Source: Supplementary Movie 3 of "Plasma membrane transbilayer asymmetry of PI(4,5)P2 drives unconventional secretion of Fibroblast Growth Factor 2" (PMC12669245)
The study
The authors use artificial vesicles and CHO-K1 cells to test whether the distribution of the lipid PI(4,5)P2 between the two membrane leaflets matters for FGF2 crossing the membrane.

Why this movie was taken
It is the symmetric condition, with 5 mol% PI(4,5)P2 in both leaflets and no kinase treatment, for comparison with asymmetric and kinase-treated symmetric vesicles. One cell-free giant unilamellar vesicle (GUV) with plasma membrane-like lipids, immobilised on glass, is filmed by confocal microscopy with 200 nM FGF2-GFP and a tracer dye added outside. Top left, red: Rhodamine-PE, membrane marker. Top right, green: FGF2-GFP. Bottom left, grey: Alexa-647, a small (about 1 kDa) dye reporting whether the membrane lets it into the lumen. Bottom right: merge. Clock (h:min:s) counts from FGF2-GFP addition and runs from 00:20:00 to 02:00:00; the frame interval of this movie is not stated. Scale bar 10 µm.

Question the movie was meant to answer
Where is FGF2-GFP on the vesicle over time, and does the tracer enter the lumen, and if so when?

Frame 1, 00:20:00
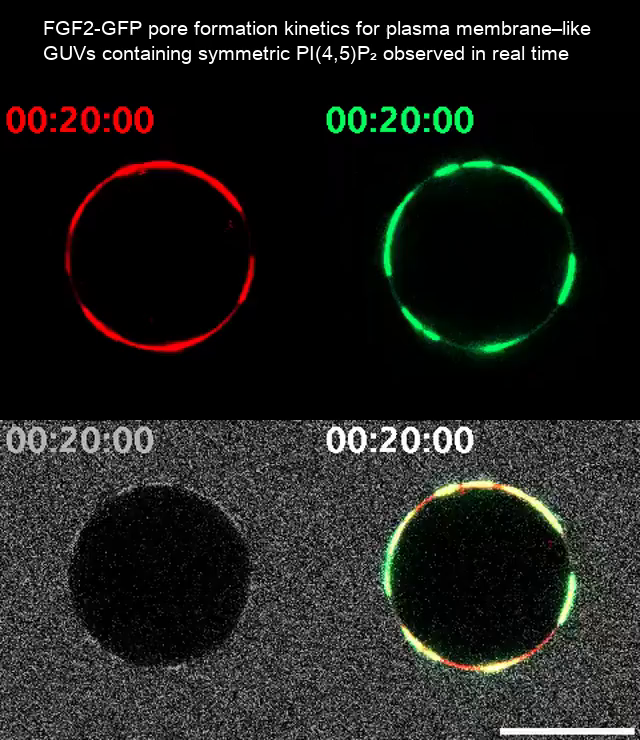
The system is a reconstituted stand-in for the plasma membrane: one cell-free vesicle about 14 µm across, challenged from outside with FGF2-GFP. In cells, FGF2 lacks a signal peptide and bypasses the ER and Golgi. Other work shows it binds PI(4,5)P2 on the inner leaflet, oligomerises there and is thought to open a lipid-lined toroidal pore, before heparan sulfates capture it on the cell surface [PMC10945597]. Here the topology is inverted, so the vesicle's exterior plays the cytosol. With PI(4,5)P2 in both leaflets, the experiment asks whether bound FGF2 can perforate a membrane lacking the lipid's normal asymmetry; Alexa-647 entry would report that.

At 20 minutes FGF2 has already been recruited, but the membrane is still sealed to the dye. FGF2-GFP is concentrated in about seven patches that occupy roughly two thirds of the rim, with much fainter stretches between them, and the lumen stays dark for both GFP and Alexa-647. Rhodamine-PE is dimmer in several FGF2-poor gaps, which suggests lateral domains that FGF2 favours or builds. Its general dimness on both flanks is a poorer guide: FGF2-free vesicles of the same study show it too, as smooth rims without patches, so there it probably reflects dye orientation in polarised light. The patches are far larger than single oligomers, so they show binding and accumulation, not pores. Binding alone has not yet produced detectable permeability.

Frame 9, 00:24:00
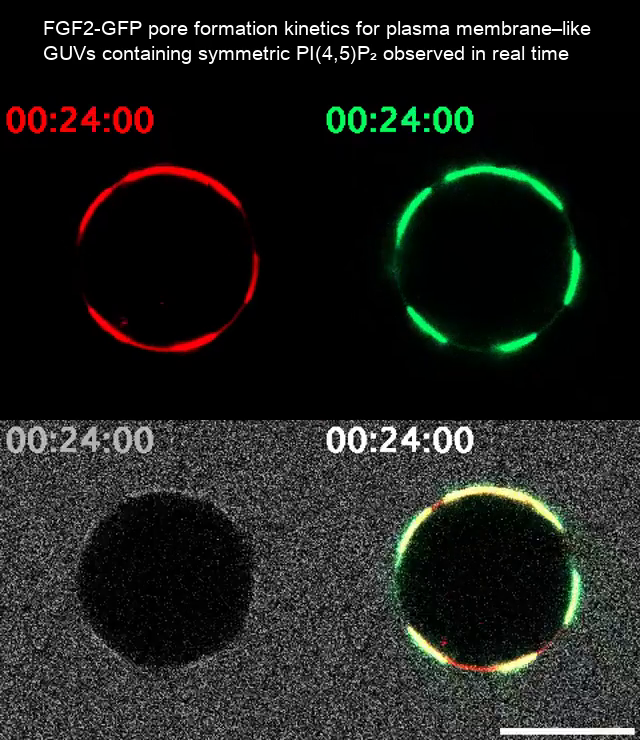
The FGF2-bearing domains probably hold still while the confocal section slips across them, and the membrane stays closed to the dye. Three neighbouring FGF2-GFP patches at the crown appear to join into one nearly continuous arc, and a broken patch at the lower left closes up. On the left flank the opposite happens: the long patch splits, and its lower piece shrinks to a faint haze just outside the rim. Over the same four minutes the section narrows steadily by about 2% and the vesicle slides in the field.

A focal plane leaving the vesicle's widest level would produce all of this: lobes of an irregular patch join or part as the cut moves, and a patch left behind at the wider level glows outside the rim. Real fusion of fluid domains would also join patches, but it would not narrow the section. These joins and splits are therefore weak evidence about whether the domains are fluid.

The lumen still excludes Alexa-647 and shows no FGF2-GFP, so bound FGF2 has not yet opened detectable pores.

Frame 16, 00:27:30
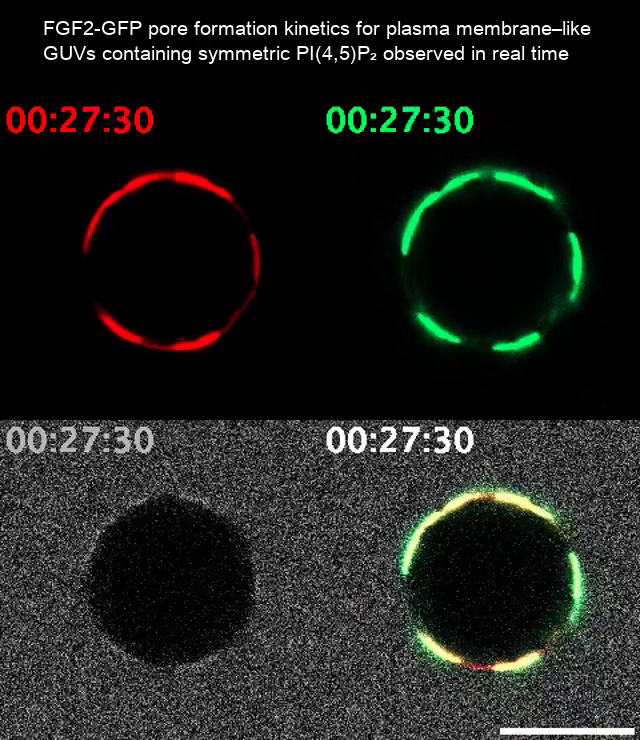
The FGF2-bearing domains again change with the level of the cut rather than clearly rearranging, and the membrane still excludes the dye. The arc across the top divides near the crown, leaving a short FGF2-poor gap, while its left half joins the patch on the upper left flank. The section narrows by a further 3-4%, FGF2-GFP haze outside the rim increases, and the patches look thicker, as expected when a focal plane moves away from the equator and cuts the membrane obliquely.

The shallow kinks where patches meet could mean a softer membrane bent by line tension or by FGF2. Oblique cuts through domains whose edges lie at different heights would look much the same, so I would not read vesicle slackening from them. At the bottom, a Rhodamine-PE-positive stretch still carries little FGF2, so the membrane there is present but holds little bound protein.

The lumen remains far darker for Alexa-647 than the surroundings, with no FGF2-GFP inside, so binding has not produced clear permeability.

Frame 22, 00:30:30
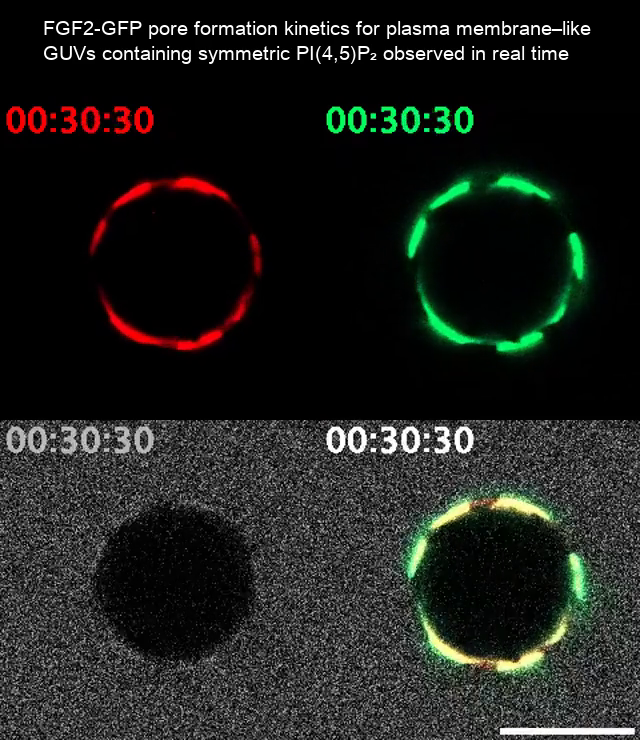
The section through the FGF2-bearing domains keeps moving toward a narrower level of the sphere, and the membrane still excludes the dye. The section narrows by about 5% in three minutes, faster than before, and FGF2-GFP haze outside the rim increases. The long upper-left patch separates into two near its earlier kink. On the lower right flank a stretch carrying both Rhodamine-PE and FGF2-GFP gradually appears, and the lower-left patch extends upward. Lipid and protein arriving together favour domains entering the section over fresh binding.

Several patches now look like short facets meeting at angles. A vesicle losing water osmotically could slacken and facet like this. But an increasingly oblique cut thickens and offsets the patches in the same way, and the steady sideways slide of the vesicle points to stage and focus drift. The facets therefore do not show that the domains are stiff plates.

The lumen stays dark for Alexa-647, with no distinct FGF2-GFP signal inside, so there is still no detectable pore opening.

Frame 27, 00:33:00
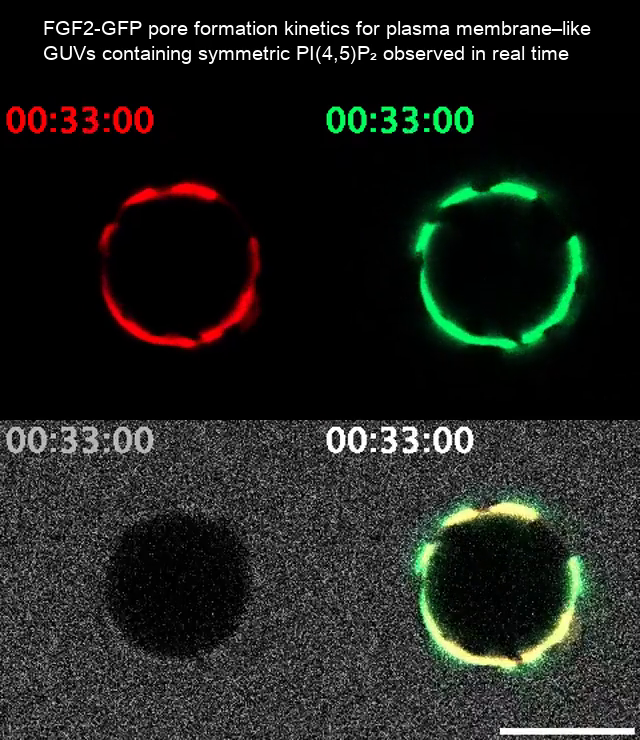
FGF2 seems to cover more of the rim, but the cut is probably moving further toward the vesicle's cap, and the membrane still excludes the dye. The lower-left domain lengthens up the flank and along the bottom, while the lower-right domain brightens and extends until it nearly meets the right-flank patch. The upper-left patches shorten. The section narrows by another 5-6%, the patches thicken, and FGF2-GFP haze grows outside the rim. A slanting cut catches more of each domain, so the wider coverage need not mean more bound FGF2.

From about 32 minutes a Rhodamine-PE-rich bulge with little FGF2-GFP comes into view outside the lower-right flank and strengthens. It is the one feature here that need not belong to the domain pattern: a lipid particle stuck to the vesicle, or a membrane bud, would look like this, and focus drift could be what brings it into view.

The lumen is still dark for Alexa-647, so there is no detectable pore opening.

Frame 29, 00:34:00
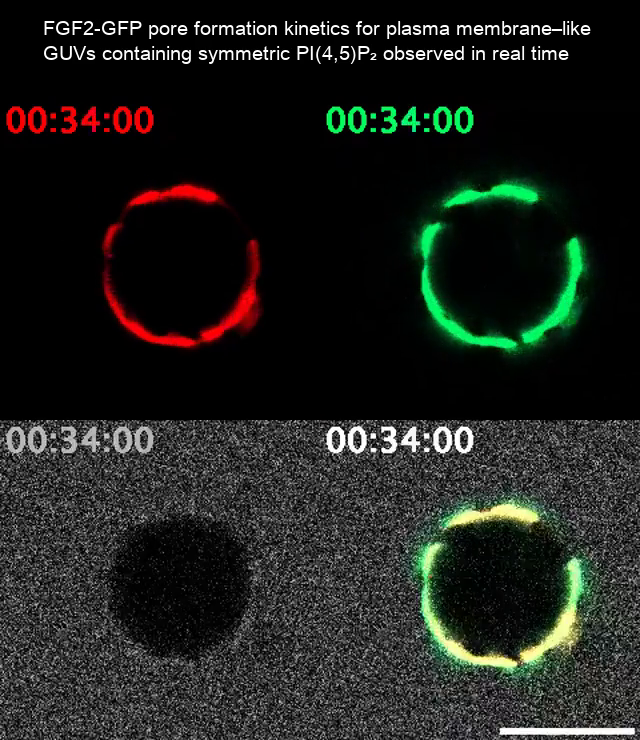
The view keeps shifting toward a narrower level of the vesicle, and the membrane still keeps Alexa-647 out. Along the left side the upper-left patch and the long lower-left domain come almost into line, and the gap at the crown narrows, though a notch remains at each. The wide FGF2-poor stretch on the upper right persists. The section narrows by nearly 2% in one minute, about the same rate as before, so these closer contacts are again what a moving, slanting cut would give and do not show that the domains attract or fuse.

The bulge outside the lower right flank strengthens in Rhodamine-PE and now carries some FGF2-GFP. It stays at one place on the rim, which favours something attached to the vesicle over passing debris; a bud and a stuck lipid particle look alike here.

The lumen remains clearly darker than the surroundings. It has brightened very slightly, most near its edge, as blur from the outside dye would in this narrow section, so dye entry is not shown.

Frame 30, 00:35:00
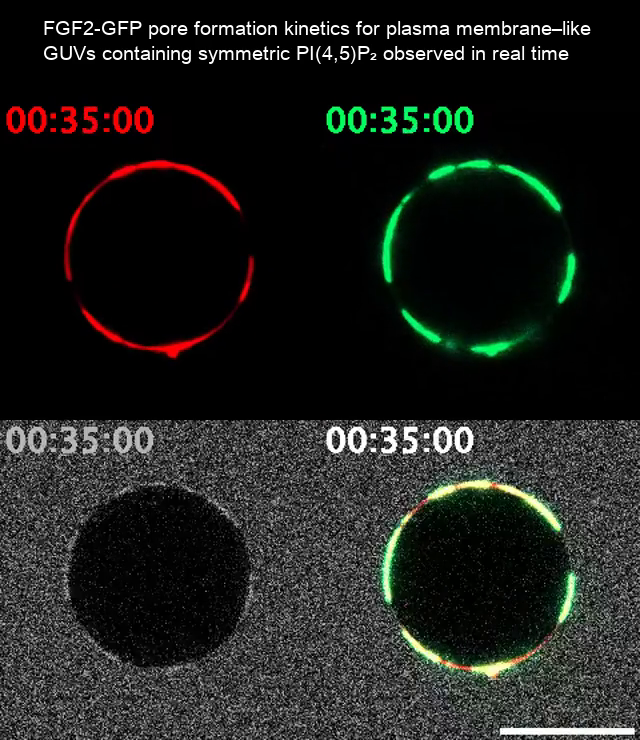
The vesicle is still sealed and has very probably not swollen; a wider section of the same sphere is now in view. Its apparent diameter jumps from about 11.4 to 13.7 µm, the size at 20 minutes, its place in the field is also restored, and the rim turns thin and smoothly round. Real growth on that scale would need over 40% more membrane area, whereas bilayers usually rupture after stretching by a few percent. Refocusing is the simpler cause. The previous section would then have lain about 4 µm from the equator.

The roughly seven FGF2-GFP domains also resemble the 20-minute layout closely, patch for patch. The domains therefore probably stayed in place while the focus wandered, which argues that they are static or pinned over 15 minutes.

One thing is new. A small protrusion carrying Rhodamine-PE and FGF2-GFP sits at the bottom, where nearby sections at 20-24 minutes showed none. It lies well round the rim from the earlier lower-right bulge, so the two need not be the same. A bud or an adhering lipid particle could both explain it.

The lumen is uniformly dark for Alexa-647, and its slight brightening at 34 minutes has gone: still no detectable pore opening.

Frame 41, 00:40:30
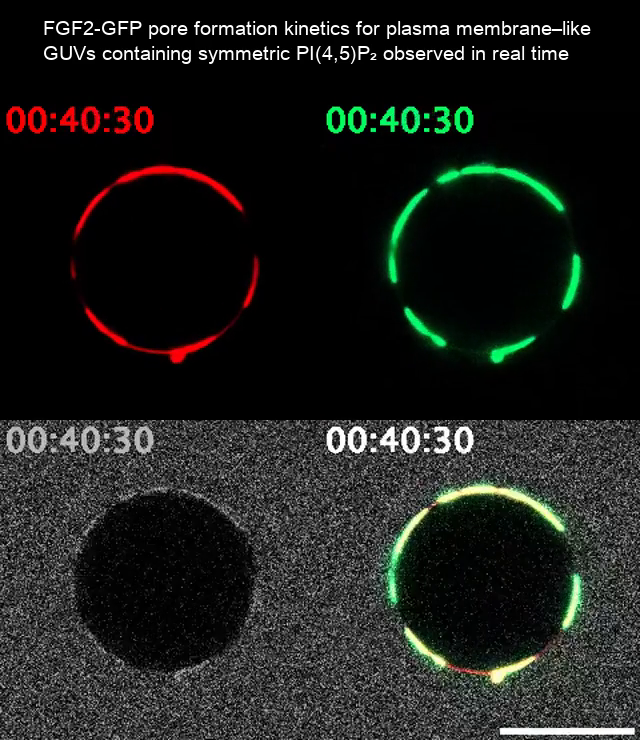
The FGF2-bearing domains stay in place on a vesicle that remains sealed, while the focal plane starts to drift again. The crown gaps close until the patches become nearly continuous with a faint seam, and the lower end of the left-flank patch begins to part. This is the sequence seen from 20 minutes onward, in the same order, and the section has again begun to narrow, by under 1%. Repetition on that scale means fixed domains cut at changing levels, not repeated fusion and splitting.

The bottom protrusion persists and sharpens into a compact knob at the end of an FGF2-GFP arc, probably as its middle comes into focus. It was missing from matching sections at 20-24 minutes, so it is a real addition, either a membrane bud or an attached lipid particle.

On the left flank, Rhodamine-PE fades more clearly than FGF2-GFP. This is weak evidence that lipid and protein separate: Rhodamine-PE is also dim on the flanks of FGF2-free vesicles, and strong FGF2-GFP is near the top of the display range, so partial loss would be hidden.

Alexa-647 remains excluded, so persistent FGF2 accumulation has still not produced detectable pores.

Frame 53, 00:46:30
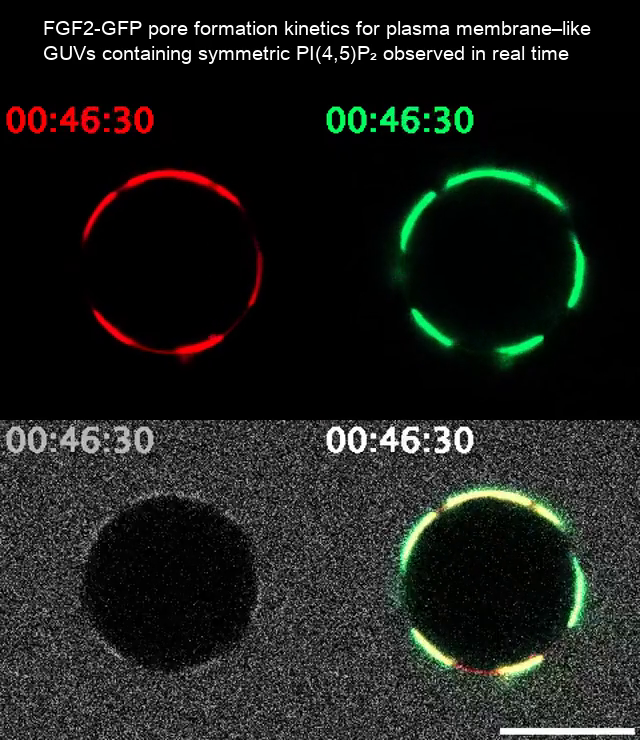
The vesicle remains sealed and its FGF2-bearing domains hold their pattern while the focus drifts slowly. The lower left-flank domain shortens to a spot, then becomes a faint FGF2-GFP haze just outside the rim. The bottom knob blurs outward in the same way, and the section narrows by 2-3%. Haze outside the rim is what structures on a wider part of the sphere give once the focal plane has left them, so unbinding need not be involved.

At the crown, the old seam closes and a new gap later divides the arc on its right side, with Rhodamine-PE also dimmer there. The resulting layout reproduces the one at about 25 minutes, including that right-hand seam. The seam is therefore a fixed boundary at one level of the sphere, and neither fusion nor splitting has to be invoked. For more than 20 minutes the domains have hardly moved relative to each other.

Alexa-647 is still excluded, so after 46 minutes of exposure dense FGF2 binding has not produced detectable pores.

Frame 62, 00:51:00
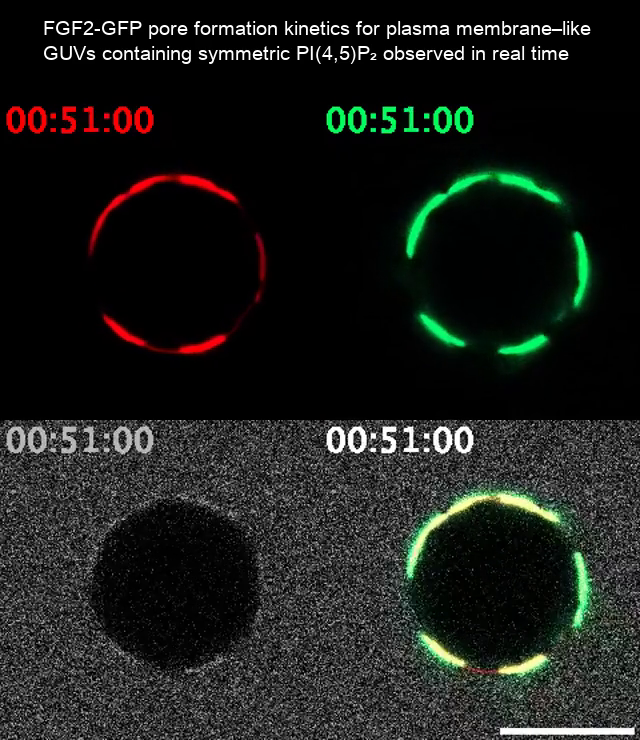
The FGF2-bearing domains again present a pattern seen earlier, and the membrane still excludes the dye. The seam on the right of the crown closes, the long arc then divides nearer its middle, with Rhodamine-PE also dimmer at the new seam, and on the left the gap to the upper-left domain shrinks to a notch. The same changes, in the same order, came between about 25 and 27 minutes as the section narrowed through similar widths, and it has now narrowed by a further 2-3%.

A repeat of the whole sequence is hard to explain by domains that flow, fuse and split, but is expected if one fixed set of irregular patches is cut at successive levels. It says that the boundaries persist for tens of minutes, not what makes them persist. Gel-like lipid, FGF2 crosslinking PI(4,5)P2, or a static vesicle whose patches simply do not drift would all fit. The haze from the left-flank domain and the knob fades as the plane moves further from them.

The lumen remains dark for Alexa-647, with no distinct FGF2-GFP inside: still no detectable pore opening at 51 minutes.

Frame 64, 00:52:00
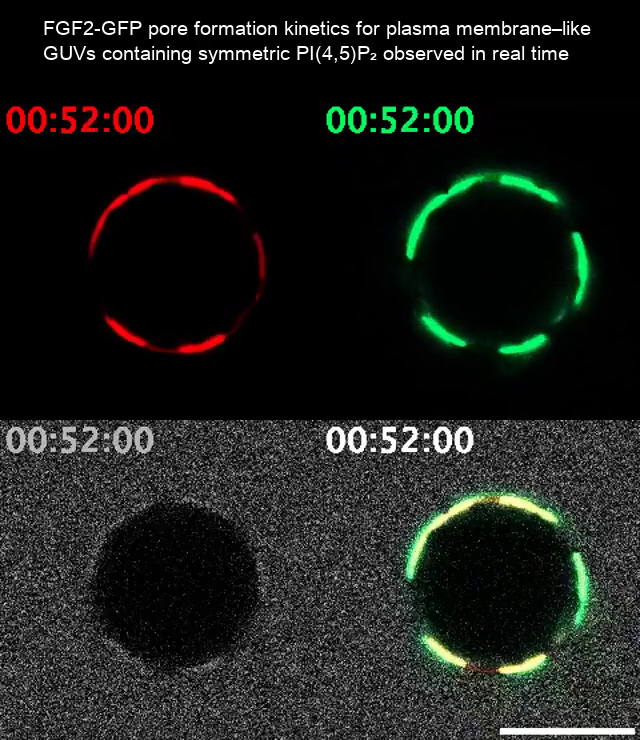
The FGF2-poor seam at the crown widens a little as the section continues to shift, while the vesicle stays sealed. The stretch between the two crown domains still carries weak Rhodamine-PE and some FGF2-GFP, so the membrane looks continuous there, with less bound FGF2, rather than torn open.

The section narrows by nearly 1% in this minute, and the layout it reaches is almost exactly that of 27.5 minutes, when the section was equally wide. A tilted domain boundary passing through the section therefore explains the widening seam better than domains drawing apart.

Alexa-647 remains excluded and no distinct FGF2-GFP signal appears inside, so there is no detectable permeability.

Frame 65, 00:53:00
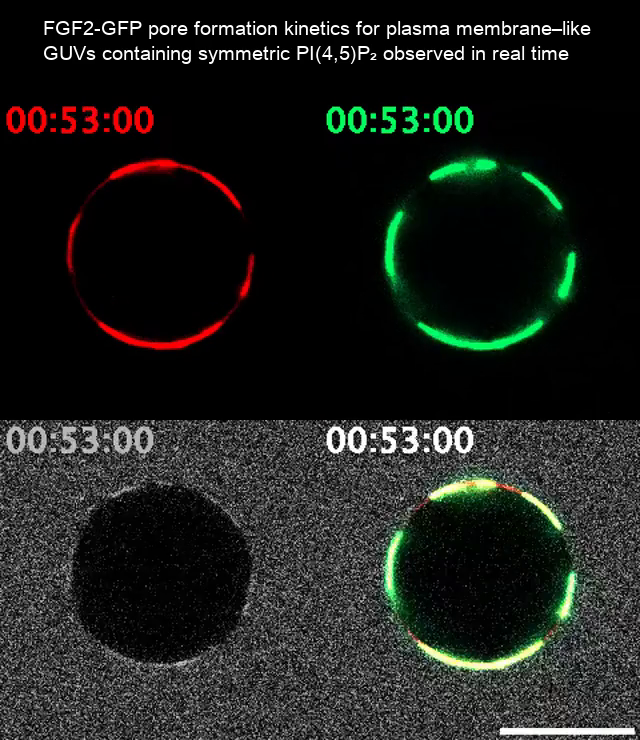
The vesicle is still sealed, and the abrupt new FGF2 pattern is most likely another refocus rather than a sudden rearrangement. The rim widens by about 5%, to roughly 13.5 µm, and the vesicle jumps back to its former place in the field. Swelling by that much would need about 10% more membrane area, difficult for a taut bilayer without a membrane reserve.

The layout is unlike any earlier section of similar width, and the bottom knob is missing. The new plane therefore probably lies on the other side of the equator, showing parts of the sphere not seen before. FGF2-GFP haze, earlier outside the rim, now lies partly just inside it at the crown and lower left. This is probably domains at a neighbouring, narrower level slightly out of focus, not translocated protein.

FGF2 remains in separate domains here too: one long arc spans the bottom, and a divided patch sits at the crown. Thin Rhodamine-PE-positive stretches between them still carry little FGF2. The patchiness thus extends over both sides of the vesicle.

Alexa-647 remains excluded, so there is no detectable pore opening at 53 minutes.

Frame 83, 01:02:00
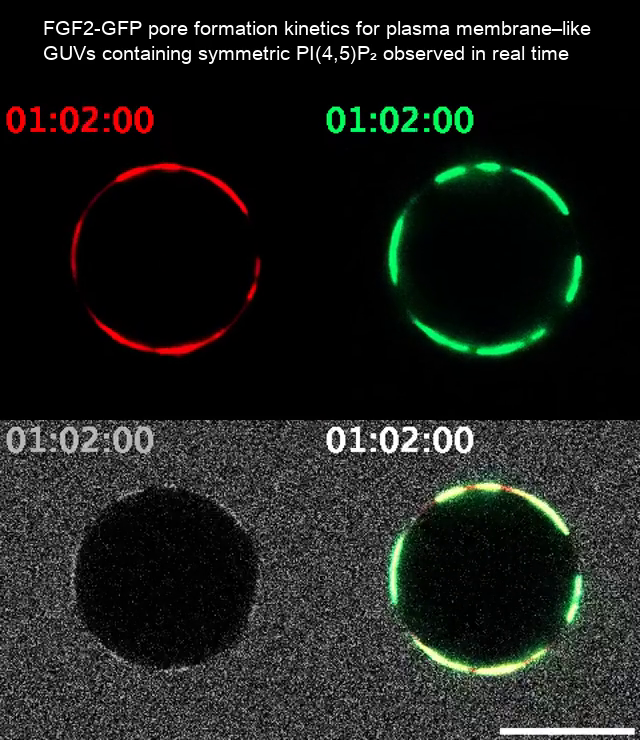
The vesicle stays sealed past the one-hour mark, and its FGF2-bearing domains change slowly as the section creeps toward the equator. Over nine minutes the long bottom arc of FGF2-GFP develops one seam and then a second, leaving three pieces. Rhodamine-PE remains at the seams, so the membrane looks continuous, with locally less bound FGF2. Meanwhile the upper-right domain grows toward the crown, with Rhodamine-PE strengthening along the same stretch, so lipid and protein probably enter the section together rather than by fresh binding.

The section widens by only about 1.5%, but near the equator the width barely changes with height: on a sphere this size that is about half a micrometre of focus drift, enough to bring patch edges in and out. The GFP haze just inside the rim fades as the neighbouring level comes into focus, which supports out-of-focus membrane over protein accumulating in the lumen. Real remodelling is not needed to explain these changes.

Alexa-647 remains excluded: 62 minutes of dense FGF2 binding to this symmetric membrane has produced no detectable pore opening.

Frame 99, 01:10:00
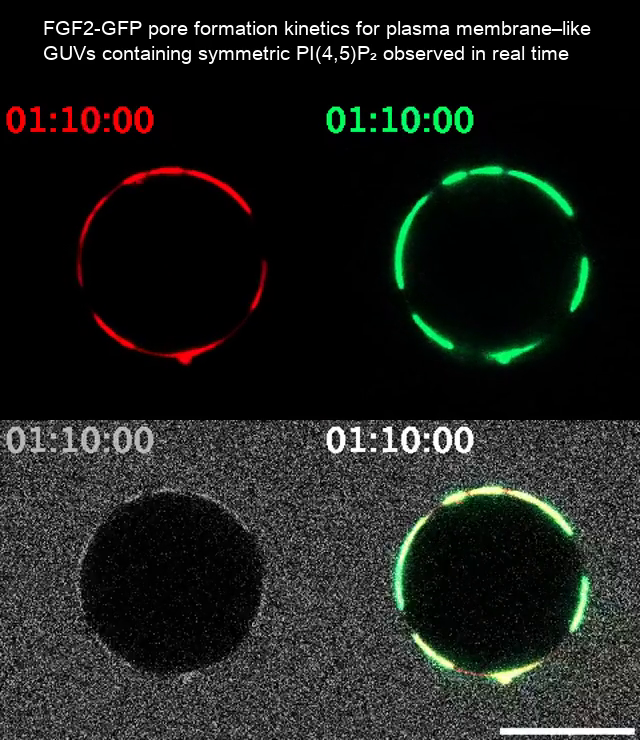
The vesicle remains sealed, and its section drifts back onto a familiar part of the sphere. Between about 64 and 67 minutes the long bottom pattern gives way to a separate lower-left domain, a gap and a short domain carrying a small knob, while the left-flank domain extends upward. The layout at about 67 minutes is nearly identical to that at 35 minutes, and by 70 minutes it matches 37.5 minutes. The focal plane has therefore probably crossed near the equator from the other side, and the same domains have kept their shapes and positions for over half an hour.

The knob reappears at exactly its former place on the rim with both Rhodamine-PE and FGF2-GFP. It is a lasting structure that left the section, not a new bud. In the gap beside it thin Rhodamine-PE still spans the rim, so the membrane looks continuous but holds little FGF2.

Alexa-647 remains excluded and no distinct FGF2-GFP fills the lumen, so there is no detectable pore opening at 70 minutes.

